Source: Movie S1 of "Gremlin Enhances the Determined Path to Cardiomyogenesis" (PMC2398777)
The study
The authors use P19CL6 (CL6) mouse embryonal carcinoma cells, a culture model of heart muscle cell differentiation, to test how the secreted BMP antagonist Grem1 acts on cells given the inducer dimethyl sulfoxide (DMSO). Differentiation is judged by filming the living cultures, by staining for muscle proteins and by gene expression.

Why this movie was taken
It is the DMSO-alone condition, with no added Grem1, for comparison with a second movie of cells given DMSO plus Grem1. Cells were plated in medium with 1% DMSO; the protocol lasts 14 days, with the medium changed daily. The matching still figure is phase contrast at 14 days; the day of filming is not stated for the movie itself. Single panel, transmitted light, no fluorescent marker, so colours report no molecule. The frames carry no clock or scale bar; frame interval and scale are not given. About half of the 618 frames are repeats.

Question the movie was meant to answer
What do cells treated with DMSO alone look like, and is there any movement in the culture, where, and with what timing?

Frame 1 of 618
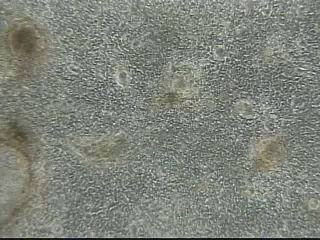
P19CL6 cells are mouse embryonal carcinoma cells that, grown as an adherent layer with 1% DMSO, can leave their stem-like state, pass through a mesoderm-like stage and become heart muscle. In other work on this line, cardiac regulators such as Nkx2-5 rise first, and spontaneous beating starts about ten days after DMSO (PMC7096375). Each beat starts with a self-generated membrane depolarisation, which raises cytosolic calcium and makes sarcomeres shorten, while gap junctions can pass the excitation between neighbours. BMP signalling supports parts of this programme, yet blocking it early raises the yield of beating cells from mouse embryonic stem cells (PMC2483414), so timing matters. Grem1 binds BMPs outside the cell, and this DMSO-only culture shows what the inducer achieves without added antagonist.

The culture has grown past confluence: small cells pack into a continuous sheet whose borders can hardly be resolved, which fits a late stage, though the filming day is not given. In several places the cells have piled into thicker, light-absorbing mounds, and at one edge a smooth-rimmed, rounded structure may be a fluid-filled cyst or dome. A few rounded, halo-ringed cells stand out from the sheet; they could be dying or loosely attached, or be living cells that have rounded up. Neither they, the sheet nor the mounds can be called muscle from shape alone; rhythmic shortening would be the functional evidence.

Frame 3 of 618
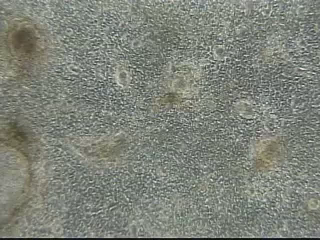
One small oval cell, just beyond the halo-ringed cell on the side away from the compact mound, begins to change shape over this short step. Almost all the rest of the stored picture is repeated unchanged, so this cell stands out as one of the few places where new detail appears. The change could be the start of a contraction, in which calcium binds troponin and myosin pulls on actin, but a single small change could also be a drifting particle or coding noise.

The mounds, the cyst-like structure and the sheet look still, but because the picture there has barely been refreshed this stillness carries no information about their contractile state. The step can neither show a resting sheet nor rule out twitches elsewhere; it only points to one cell worth watching.

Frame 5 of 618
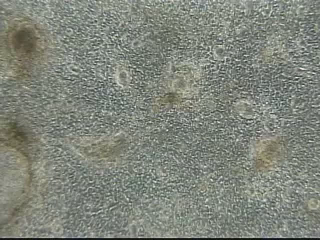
The small oval cell beyond the halo-ringed cell reaches the peak of its brief change in shape, while the compact mound, the cyst wall and the sheet between them keep their positions. The movement is confined to that one cell: the sheet around it is not dragged along. If this is shortening, the force is too small, or the cell too loosely tied to its neighbours, to pull the crowded layer.

The fine texture sharpens everywhere at once, because compression is refining the picture, and this hides any similarly small twitch elsewhere. The halo-ringed cell also changes slightly, but under this field-wide sharpening its change cannot yet be read as movement. Slower behaviours such as migration, division or cyst swelling would not show over so few frames if filming is near real time.

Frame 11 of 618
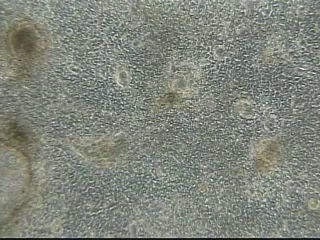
The halo-ringed cell is relaxing. Its bright rim and darker centre ease outward over about six frames and then settle, while the sheet around it stays still. The small oval cell beside it returns to its resting shape over the same frames. A fast settling of this kind fits muscle relaxation, in which calcium is pumped back into the sarcoplasmic reticulum and out of the cell so that crossbridges detach, and if the movie runs near real time it takes about two tenths of a second.

The halo-ringed cell was therefore probably contracted when the movie began, although the early sharpening of the picture adds uncertainty. Such active movement argues against this rounded cell being dead. The compact mound, the cyst wall and the sheet between them show no shared displacement. One relaxation does not yet make a rhythm, and transmitted light cannot say whether these are heart muscle cells or another contractile type.

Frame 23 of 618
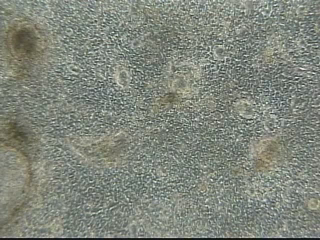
Single cells twitch while the sheet around them stays still. A cell at the field border beside the cyst-like structure twitches near frame 21, and by frame 23 the paler of the two ring-shaped cells near the small mound has started to pull in. Two more rounded cells near the far border start at the same time. Each movement develops within two to four frames, about a tenth of a second if filming is near real time. That is far too fast for crawling or swelling, but it suits sarcomeres shortening after a sudden calcium release.

The halo-ringed cell and the small oval cell beside it now stay in their resting shape, so contraction in one place does not summon it in another. The compact mound, the cyst wall, the edge of the small mound and the elongated refractile cells hold their positions. The sheet does not contract as a whole; any contractile cells are scattered in it.

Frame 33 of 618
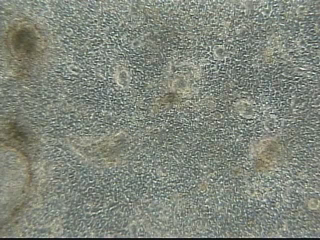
Several separate cells contract and relax in these few frames. The two neighbouring ring-shaped cells near the small mound pull in together around frames 25 to 27, and a third spot beside them follows about four frames later. A lone ring-shaped cell farther off shortens at about frame 27, with the sheet just beside it following some two frames behind. The rims move inward by only a few per cent of the cell's width, then ease back more slowly than they moved in. That asymmetry is typical of muscle, where calcium release is abrupt and its removal takes longer.

The short lags within each group suggest that excitation passes from cell to cell, probably through gap junctions, although a mechanical tug could also link them. A cell beside the cyst wall twitches near frame 27, and the small oval cell twitches again near frame 29, about 24 frames after its first. The intervening sheet, the mounds and the cyst wall do not move, so each small group appears to be paced on its own.

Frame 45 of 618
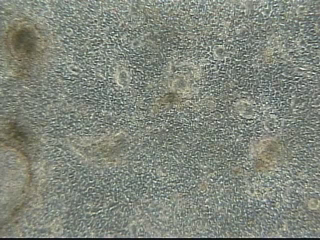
A different set of cells now contracts. The halo-ringed cell pulls in at about frames 35 to 37, and an oval cell between it and the compact mound twitches at frame 35. An elongated cell at the field border beyond the crescent-shaped thickening shortens at about frame 37. The near part of the crescent's rim moves at frame 35 and its far end about two frames later. The crescent therefore probably contains a thin contractile strand, or linked muscle cells, along which excitation or tension travels.

Two cells on the far side of the sheet, one between the crescent and the small mound and one beyond the small mound, contract more slowly and peak near frames 43 to 45. The small dark mound and the compact mound do not shorten. The ring-shaped cells that twitched earlier are back at rest, so the sites fire out of step, as expected if each small group has its own pacemaker and the cells between do not conduct.

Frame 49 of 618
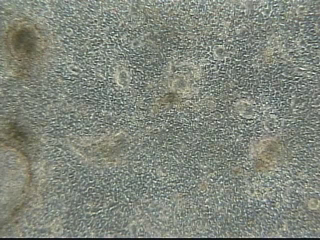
Two slowly contracting cells, one beyond the small mound and one between it and the crescent-shaped thickening, are relaxing over these few frames, and a faint spot near the far border twitches at about frame 47. Relaxation takes several times longer than the pull-in, which fits calcium being removed more slowly than it was released.

The thickened tissue capping the cyst-like structure changes slightly in shading, but the cyst wall and the compact mound hold their positions, so the cap is not contracting. The halo-ringed cell, the small oval cell beside it and the ring-shaped pair are in the resting part of their cycle. The sheet itself does not move, which keeps the contraction confined to scattered cells rather than to the thick tissue.

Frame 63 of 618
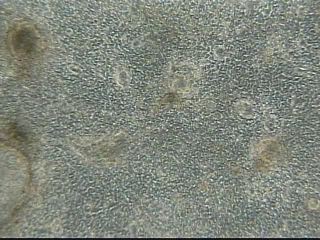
Most of the contractile cells are now between beats, but three are not. The small oval cell twitches again near frame 55, some 26 frames after its last beat, a cell beside the cyst-like structure twitches near frame 59, and a rounded cell near the far border does so near frame 61. If filming is near real time, the oval cell is firing a little more than once a second. Such steady repetition points to an internal pacemaker, in which the membrane drifts back to threshold after each beat, rather than to chance jostling.

The halo-ringed cell, the ring-shaped pair and the lone ring-shaped cell hold their resting outlines throughout, although the oval cell lies close to the halo-ringed one. The two are therefore not coupled strongly enough for one to trigger the other. The small dark mound, crescent-shaped thickening, compact mound and cyst wall also stay in place here.

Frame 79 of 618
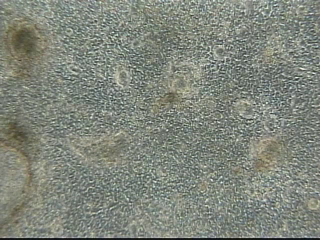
The scattered cells go through a second round of beats. The ring-shaped pair near the small mound pulls in together at frame 67, about 40 frames after its last beat, and the third spot beside it follows near frame 71. The lone ring-shaped cell also shortens at frame 67, with its neighbour two frames behind, and a cell beside the cyst wall does the same. The halo-ringed cell beats at about frames 69 to 71, and the rim of the crescent-shaped thickening at about 77 to 79. If filming is near real time, most of these cells are beating about once every 1.1 to 1.4 seconds.

The order within each small group is the same as before, which supports coupling between the members. The near coincidence of distant groups here may be chance, because their intervals differ slightly. The small mound, the compact mound and the cyst wall still do not move, so the beating tissue is the rounded cells and the crescent's rim, not the dense mounds.

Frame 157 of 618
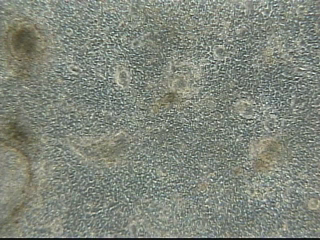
The scattered cells keep beating, each at its own rate. The small oval cell contracts four times, about every 25 frames. The halo-ringed cell beats twice, about 35 frames apart, and the ring-shaped pair twice, about 42 apart. The oval cell near the compact mound beats only at frames 91 and 153, and a cell beyond the small mound just once. If filming is near real time, this spans roughly one beat every 0.8 seconds to one every three seconds or so. Intrinsic pacemaker rates vary widely among immature cardiac cells, so this spread is what separate, poorly coupled pacemakers would give.

The lone ring-shaped cell, in step with the ring-shaped pair one cycle earlier, now beats about four frames after it, so the two groups are not locked together. Fine specks also drift over the layer along parallel paths, from the compact-mound side toward the cyst side. The cells beneath do not shift with them, so this is medium carrying loose material, not migration. The mounds and the sheet between the beating cells stay still.

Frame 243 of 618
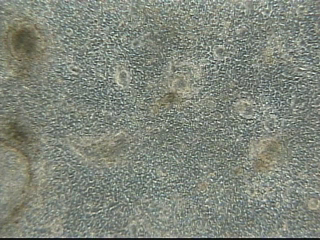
The beating continues in the same scattered cells, and the halo-ringed cell now adds a smaller second contraction, near frame 211, before it has fully relaxed from a beat at about frame 202. The second pull repeats the same pattern of rim movement, so it comes from the cell rather than from a speck drifting past. An extra depolarisation during incomplete recovery, or a pulse arriving from a neighbour, could cause such a doublet; the movie cannot say which.

The ring-shaped pair stays regular, beating at about frames 193 and 241, and the small oval cell still fires about every 26 frames. The lone ring-shaped cell beats near frames 161 and 201, out of phase with the pair. The crescent's rim contracts at about 167 and 211, its far end again slightly later. No beat spreads across the sheet between these groups, and the compact mound, small mound and cyst wall remain still.

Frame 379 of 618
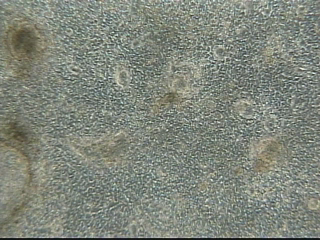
Some of the beating cells pause while others keep steady time. The oval cell near the compact mound waits about 92 frames before beating at frame 315, then only 54 before the next beat. The cell beyond the small mound is silent for about 136 frames before contracting near frame 357. Between them, the ring-shaped pair beats every 40 to 44 frames and the small oval cell five times at its usual spacing. Long pauses probably mean that the slow pacemaker depolarisation sometimes fails to reach threshold, and a neighbour that was well coupled would normally have rescued the beat.

The halo-ringed cell again shows small second contractions after the beats near frames 245 and 321. The crescent-shaped thickening ends where it began, because its rim contracts and recovers rather than tightening for good. The compact mound, small dark mound and cyst wall do not move, and the sheet between the beating cells carries no visible wave.

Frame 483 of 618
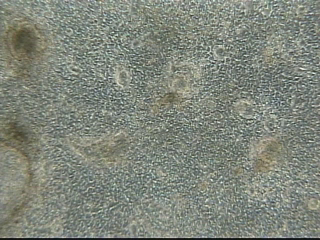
The scattered cells keep contracting with unchanged strength. The ring-shaped pair beats near frames 411 and 455, the lone ring-shaped cell near 413 and 467, the halo-ringed cell three times and the small oval cell four times. The depth of each beat is about the same as earlier in the movie, so the cells are neither tiring nor visibly gaining force; their calcium handling and energy supply appear steady over this time.

Regularity differs between cells. The small oval cell varies by only about one frame around a 25-frame interval and the pair by about two around 43, while the oval cell near the compact mound varies by about twelve around 69. Even rhythms suggest a well-developed pacemaker current and calcium cycling, whereas uneven ones suggest a cell working close to threshold. The small mound and the compact mound still do not shorten, so thickening of the tissue does not predict contraction here.

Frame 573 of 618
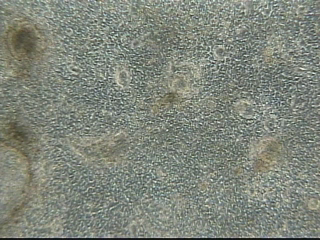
The same cells are still beating near the end of the movie, with no new area recruited. The ring-shaped pair contracts near frames 501 and 543, the lone ring-shaped cell near 509 and 565, the halo-ringed cell three times and the small oval cell four times. The cell beyond the small mound adds one slow beat near frame 557. A rounded cell near the far border beats at about frame 487, only some twelve frames after its previous beat, so doublets are not limited to the halo-ringed cell.

The movement around each cell still fades within about one cell width. The cells between are probably non-muscle or undifferentiated cells that neither contract nor carry the impulse far enough to join the groups. This would explain why many pacemakers can run side by side without capturing one another. The mounds, the cyst wall and the surrounding sheet remain in place, while loose specks continue to drift slowly overhead.

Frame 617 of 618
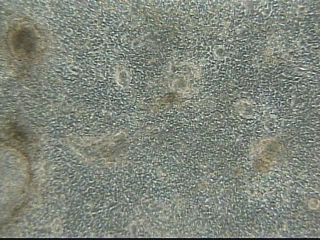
The culture ends with its scattered cells still beating independently. In this last stretch the small oval cell contracts near frames 585 and 611, the ring-shaped pair near 587, the halo-ringed cell near 589, the elongated border cell near 605 and the lone ring-shaped cell near 609. Fast pull-in, slower relaxation and repetition without any stimulus fit muscle with working sarcomeres, calcium cycling and its own pacemaking, most likely cardiac in this model, though unlabelled cells cannot be identified by movement alone.

DMSO alone has therefore probably produced some beating heart muscle, but as single cells and small groups rather than a connected tissue. Each movement is only a few per cent of a cell's width, and the sheet, the compact mound, the small mound and the cyst wall stay still to the end. What seems to be missing is number and coupling of muscle cells, not contraction itself. As the DMSO-only reference, the movie gives a sparse, unsynchronised baseline, and it does not by itself show what Grem1 adds.

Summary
P19CL6 cells given DMSO can leave their stem-like state and, in other work, become beating heart muscle about ten days later (PMC7096375). Here they form a crowded, continuous sheet with thicker mounds, a cyst-like structure and scattered rounded or ring-shaped cells. The sheet as a whole does not contract, but at least fourteen separate sites in it twitch repeatedly from start to end. They include the halo-ringed cell, a small oval cell beside it, the ring-shaped cells near the small mound, and the rim of the crescent-shaped thickening. Each cell pulls in within two to four frames, relaxes more slowly and moves by only a few per cent of its width; the movement fades within about one cell width. The compact mound, the small mound and the cyst wall show no beat. Such repeated, unstimulated, muscle-like twitches probably come from cardiac cells with their own pacemaking, although nothing in this unlabelled movie identifies the cell type. Loose specks drift slowly overhead in parallel while the cells stay put, which is flow of medium, not migration.

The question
There is movement: small, local and rhythmic, but not shared. The small oval cell beats about every 25 frames, the halo-ringed cell every 35, the ring-shaped pair every 43, the lone ring-shaped cell every 49, the oval cell near the compact mound every 69 and a cell beyond the small mound every 100 or so. At about thirty frames a second, this would be roughly 70 down to 18 beats a minute; the true interval is not given. Neighbours within a group beat together or two to four frames apart, whereas distant groups drift in and out of phase. The kymograph line shows no beat because it runs through quiet sheet between beating cells. In the companion movie with Grem1, about half of the field moves, almost all of it at one shared rhythm. That contrast is in extent and synchrony, from one field of each and with the filming day not stated, so it does not measure how much Grem1 adds or show how it acts.

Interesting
First, many pacemakers run side by side without capturing one another, while members of small groups stay in step. Muscle cells are probably too sparse, and separated by cells that do not conduct, for one rhythm to win. Confidence is high for the separate rhythms and moderate for the cause. Calcium imaging with connexin 43 staining, and a gap-junction blocker, would test it.

Second, the beating cells are mostly rounded or ring-shaped cells and a thin rim, while the dense mounds are silent. Piling up is therefore not a sign of working muscle here, although a mound may be too thick to show a weak beat. Staining the same field for sarcomeric myosin, Nkx2-5, Oct4 and cleaved caspase-3 would separate muscle, undifferentiated and dying cells.

Third, the rhythm is irregular in some cells: the halo-ringed cell sometimes adds a small second contraction about ten frames after a beat, and slower cells skip long stretches. Afterdepolarisations, unstable calcium cycling or input from a hidden neighbour could explain this. Confidence is high for the events and low for the mechanism. Voltage and calcium recording from the same cell would distinguish them.

The slow brightening of one spot in the kymograph is probably drifting material: the spot shifts slightly in the same direction as the specks and has no beat.

